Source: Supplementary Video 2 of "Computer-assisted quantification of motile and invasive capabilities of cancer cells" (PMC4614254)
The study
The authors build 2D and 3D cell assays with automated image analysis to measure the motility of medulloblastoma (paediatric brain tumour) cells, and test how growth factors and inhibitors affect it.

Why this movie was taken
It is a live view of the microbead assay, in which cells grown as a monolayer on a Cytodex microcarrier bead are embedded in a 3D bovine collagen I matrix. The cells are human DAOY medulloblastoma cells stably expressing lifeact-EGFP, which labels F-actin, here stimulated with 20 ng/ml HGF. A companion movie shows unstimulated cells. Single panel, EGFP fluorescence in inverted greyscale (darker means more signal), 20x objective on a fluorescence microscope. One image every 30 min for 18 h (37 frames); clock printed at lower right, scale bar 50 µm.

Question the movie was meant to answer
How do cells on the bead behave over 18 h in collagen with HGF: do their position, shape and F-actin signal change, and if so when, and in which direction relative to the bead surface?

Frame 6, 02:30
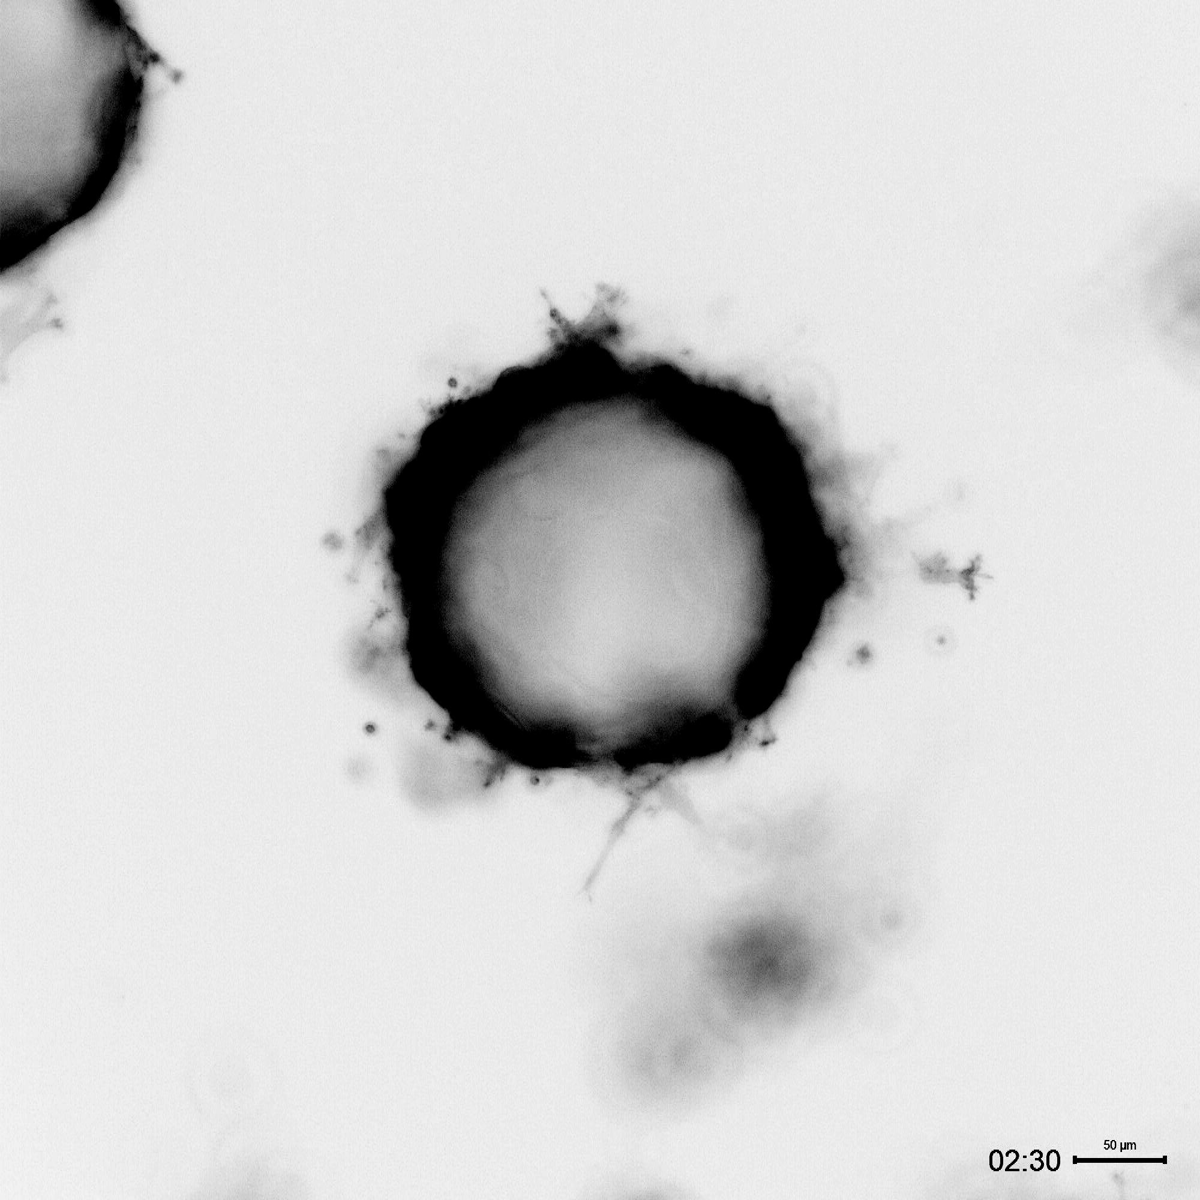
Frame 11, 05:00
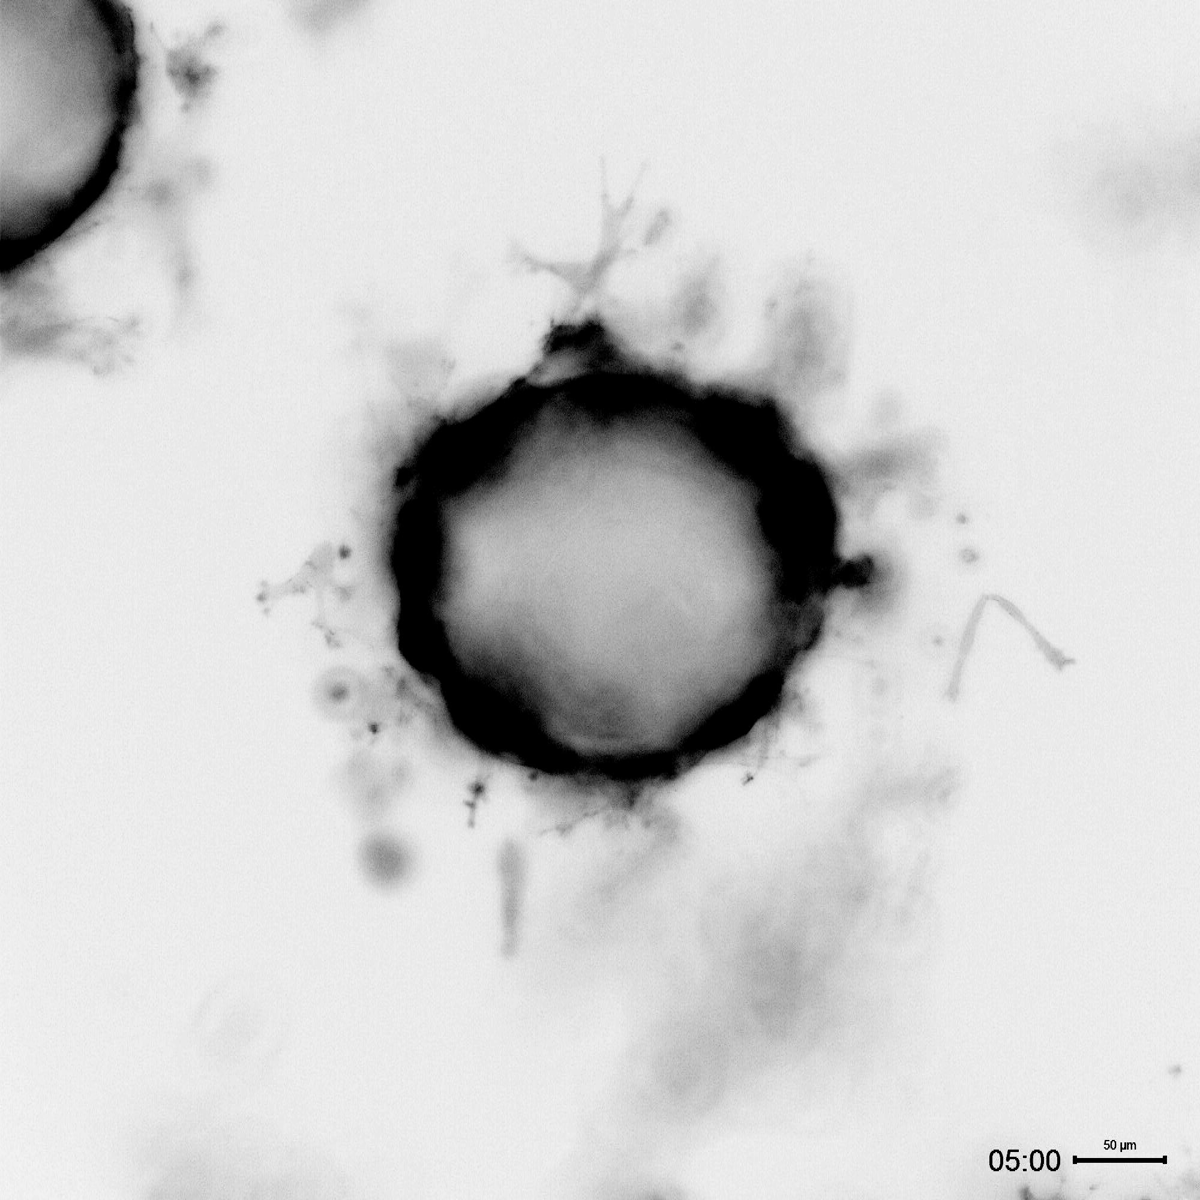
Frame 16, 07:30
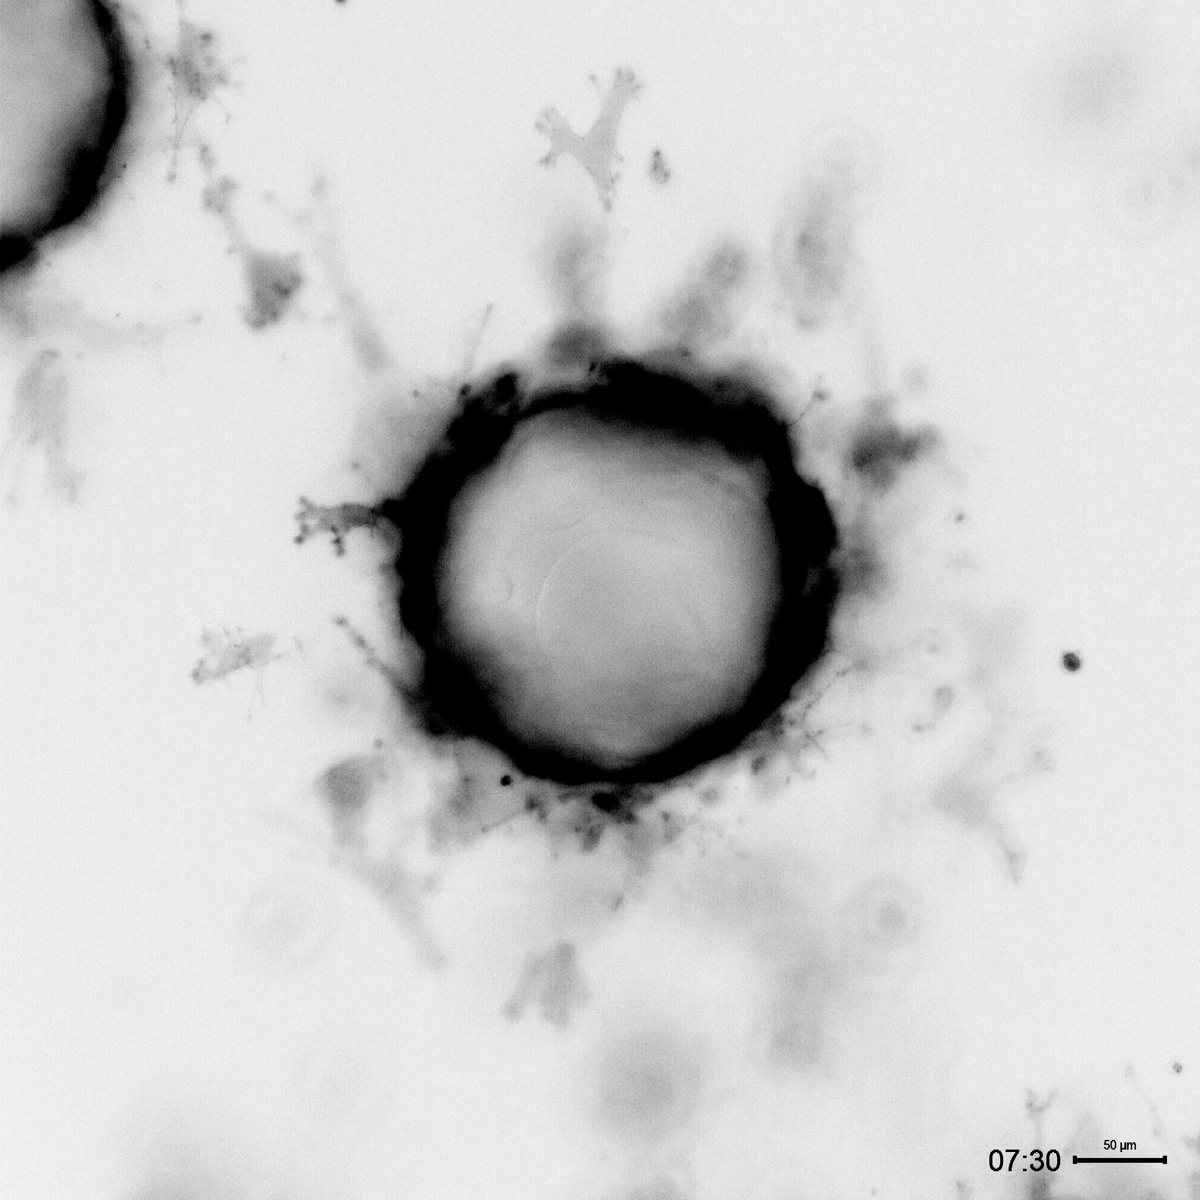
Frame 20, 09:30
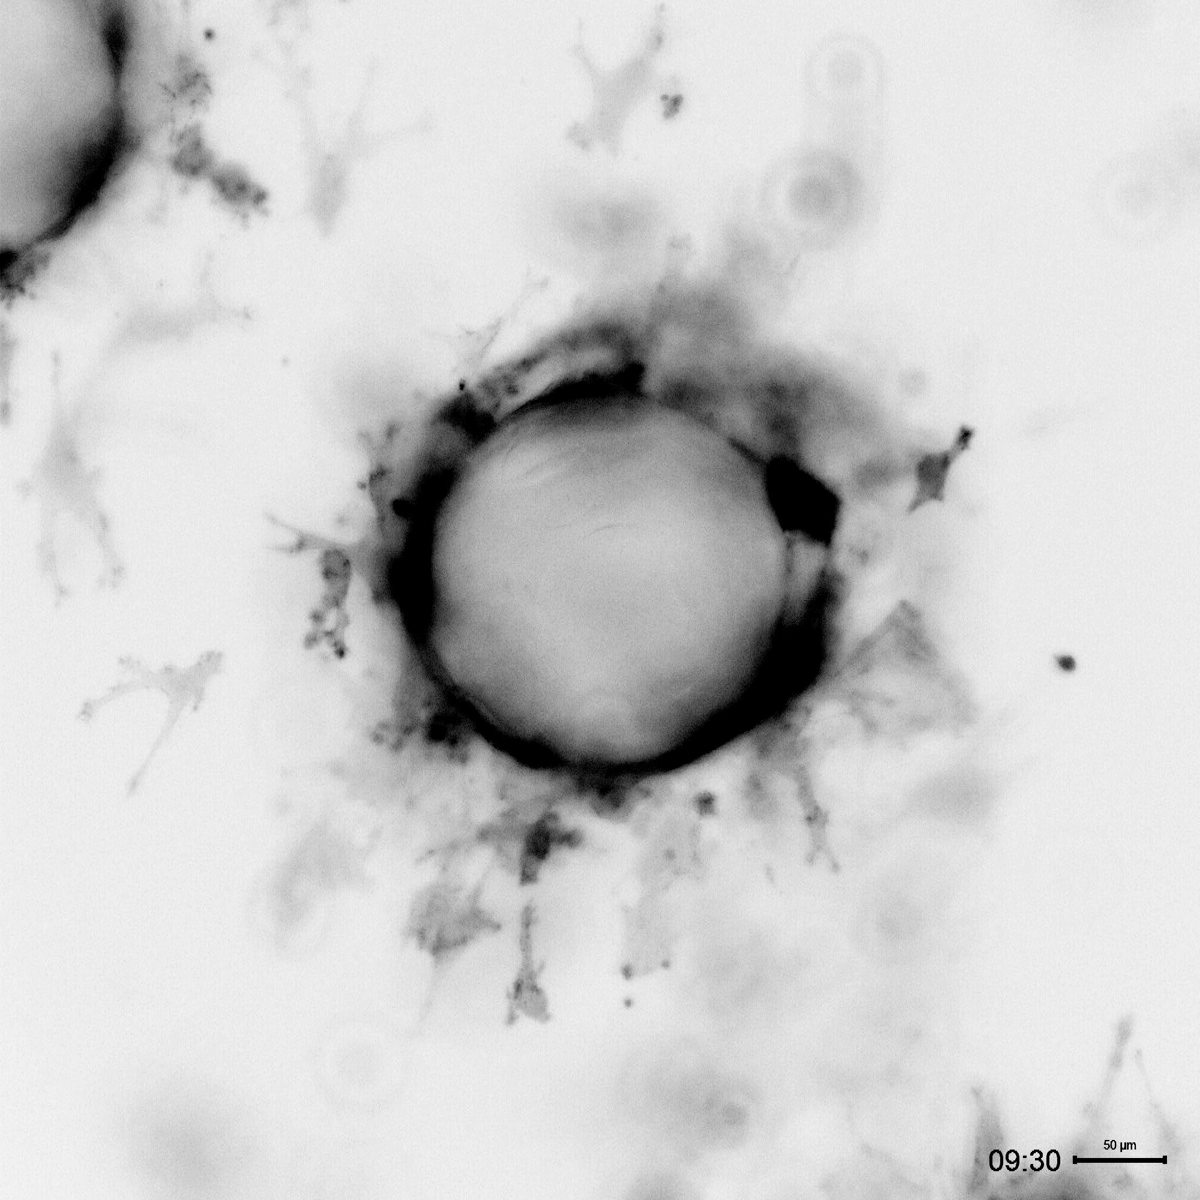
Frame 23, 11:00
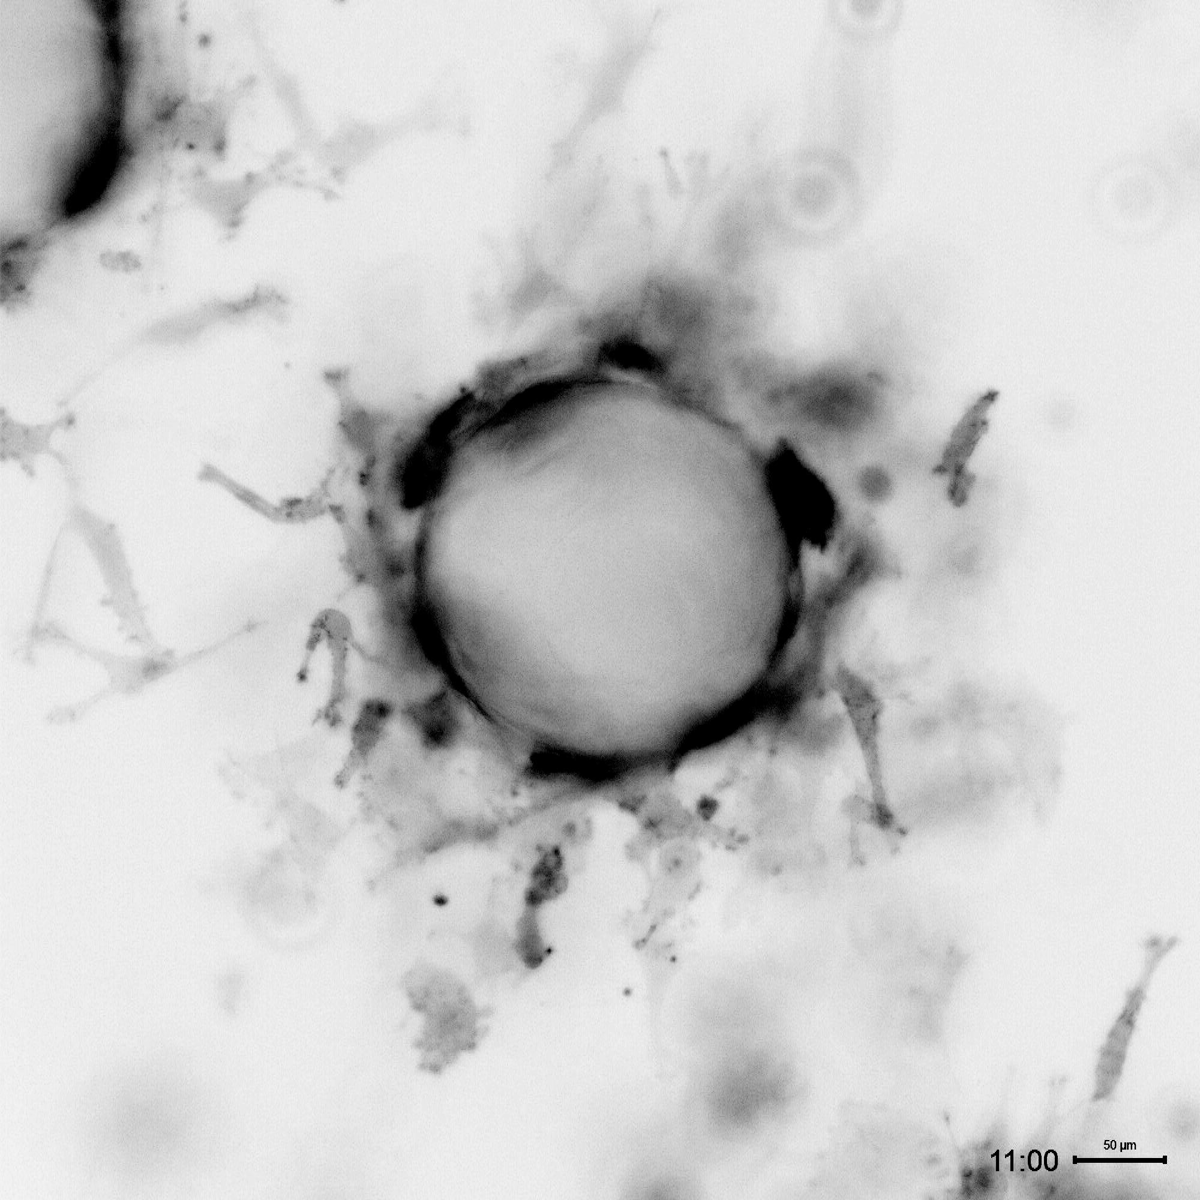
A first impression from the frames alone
An actin-rich piece with no visible cell body remodels far from the bead, then collapses to a stationary dot. Seen: a forked tip loses its visible link to the bead, opens into a V with long arms by frames 9-11, shrinks to a small wedge at frame 12, and leaves a dense dot that hardly moves from frames 13 to 21. Known: anucleate cell fragments and cytoplasts can keep protruding and moving for hours. Inference: this could be a severed leading process that stayed active for about 2-3 h before collapsing, so tips may break off during HGF-driven probing. A cell mainly outside the focal plane, or a faint continuous shaft, remains possible.

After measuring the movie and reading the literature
Detached tumour-cell piece forks, then snaps in two
In one movie a small forked piece of a brain-tumour cell separated from the bead, stretched in two directions and snapped at the fork into two similar parts that both shrank; similar snapping was seen in the matching movie without growth factor, but whether any piece lacks a nucleus was not tested directly.

What cannot be settled comes first: there is no nuclear or membrane marker, so "anucleate" and "severed" are inferences.

The reader saw a real event but missed its main step. In the HGF-treated DAOY movie a thin forked structure reaches out of the bead in frames 4-5 and is separated from it from frame 7. Over two hours it stretches into a V. Between frames 11 and 12 the V snaps at its apex. The reader followed only the right piece; the left is also there. Segmentation puts the two parts at 97% of the V's signal, fixed apertures at 75%, and the unsplit V itself fluctuates between 87k and 106k. So the structure did not collapse to a dot: it divided, and both parts drew in. The right part kept a steady signal for over 4 h, showed small points in frame 19, lost about 70% of its signal in frame 22 and was gone in frame 23. Bursting and leaving focus are not separated.

The unstimulated movie has two further breaks in one lineage. A V loses an arm by frame 25, and that arm splits in frames 28-29 into a static dot and a piece that crawls on. The total is 3 breaks in 2 objects, in 2 of 6 movies, all DAOY. A spheroid movie shows a detached sliver shrinking without breaking. HGF is not required, but rates were not compared.

Is there a nucleus? The main V is at most 9-13.5 um wide, against 19-29 um in five reference cells measured the same way, and has about half a cell's signal. Fig S2B shows similar arms attached to a wide nuclear body. This favours a fragment, at about 60%. The same test came out differently for the unstimulated V: it keeps a 16-19 um dense apex and more signal, so it is probably a nucleated cell that shed an arm. Only the shed arm and its products, 10-12 um wide, resemble fragments. Mitosis is unlikely: dividing cells here round up fully.

The paper counts stained nuclei at 24 h and reports no fragmentation in the passages and figures opened. The nearest precedent opened is PMC7265309: dendritic cells lacking microtubules or Lfc are pulled apart by competing protrusions into migratory cytoplasts. What remains new is the same kind of break in medulloblastoma cells without such perturbation. The pulling mechanism is inferred from shape. Nuclear dye, membrane marker and z-stacks every few minutes would decide it.

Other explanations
1. A small nucleated cell tore, one piece keeping the nucleus: about 25% for the main V; the leading reading for the first Video 1 break.
2. A cell mainly outside the focal plane (about 10%). For: non-confocal, with about 50 um depth of field stated for the paper's counting images (Fig S4). Against: no blurred body beside the V; the two pieces account for 75-97% of the signal.
3. Faint unbroken membrane shaft (about 3%): lifeact would not show a bare tube. Against: gap near background in frames 7-11.
4. Mitosis (about 2%). Against: division here rounds the cell (about 26 um, 250k, frame 34) with two round daughters (frame 35).
5. Dying debris: active arm extension in frames 7-11 speaks against it before the break; death of the dot at frame 22 is possible.
6. HGF-caused tip loss: not supported. Breaks also occur without HGF; rates were not counted, so an HGF effect is neither shown nor excluded.

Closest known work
PMC7265309 (passages opened), nearest: dendritic cells in collagen and branching channels; with nocodazole or loss of Lfc, competing protrusions advance until the cell ruptures into motile pieces; over 25% of Lfc-/- cells auto-fragment into migratory cytoplasts. Same: competing fronts, rupture, motile pieces, lifeact. Differs: leukocytes under perturbation. Left as new: the same kind of break in DAOY medulloblastoma cells with no cytoskeletal perturbation, and a second break in a product.
PMC2645504 (abstract only): model of locomotion and cytofission.
PMC4552846 (abstract only): needle-cut anucleate fragments bleb.
PMC12341899 (abstract only): enucleated unicellular organisms move.
From memory, not found: DOCK8-deficient T-cell shattering in collagen; a lead only.

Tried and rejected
A check returned no output; redone in a check. First width test leaked into neighbours in most frames and is discarded, apart from prompting the tighter-box test in a check. In a check the V outlines in frames 10-11, the left piece in frame 12, Video 1 frames 19, 20 and 24, and most reference cells touch the crop edge; Video 1 frames 19-20 and cell E merge with background and are not used. Conservation of the first Video 1 break is not claimed: the sibling piece is contaminated by a blurred neighbour. Earlier claim of 4-7 um arms is kept only for the six half-maximum profiles in frames 10-11. Drift at most 1.5 px in frames 18-25; no repeated frames; background 230-237. Greyscale linearity is unknown; the dot's peak (up to 209 levels) is near the display limit.

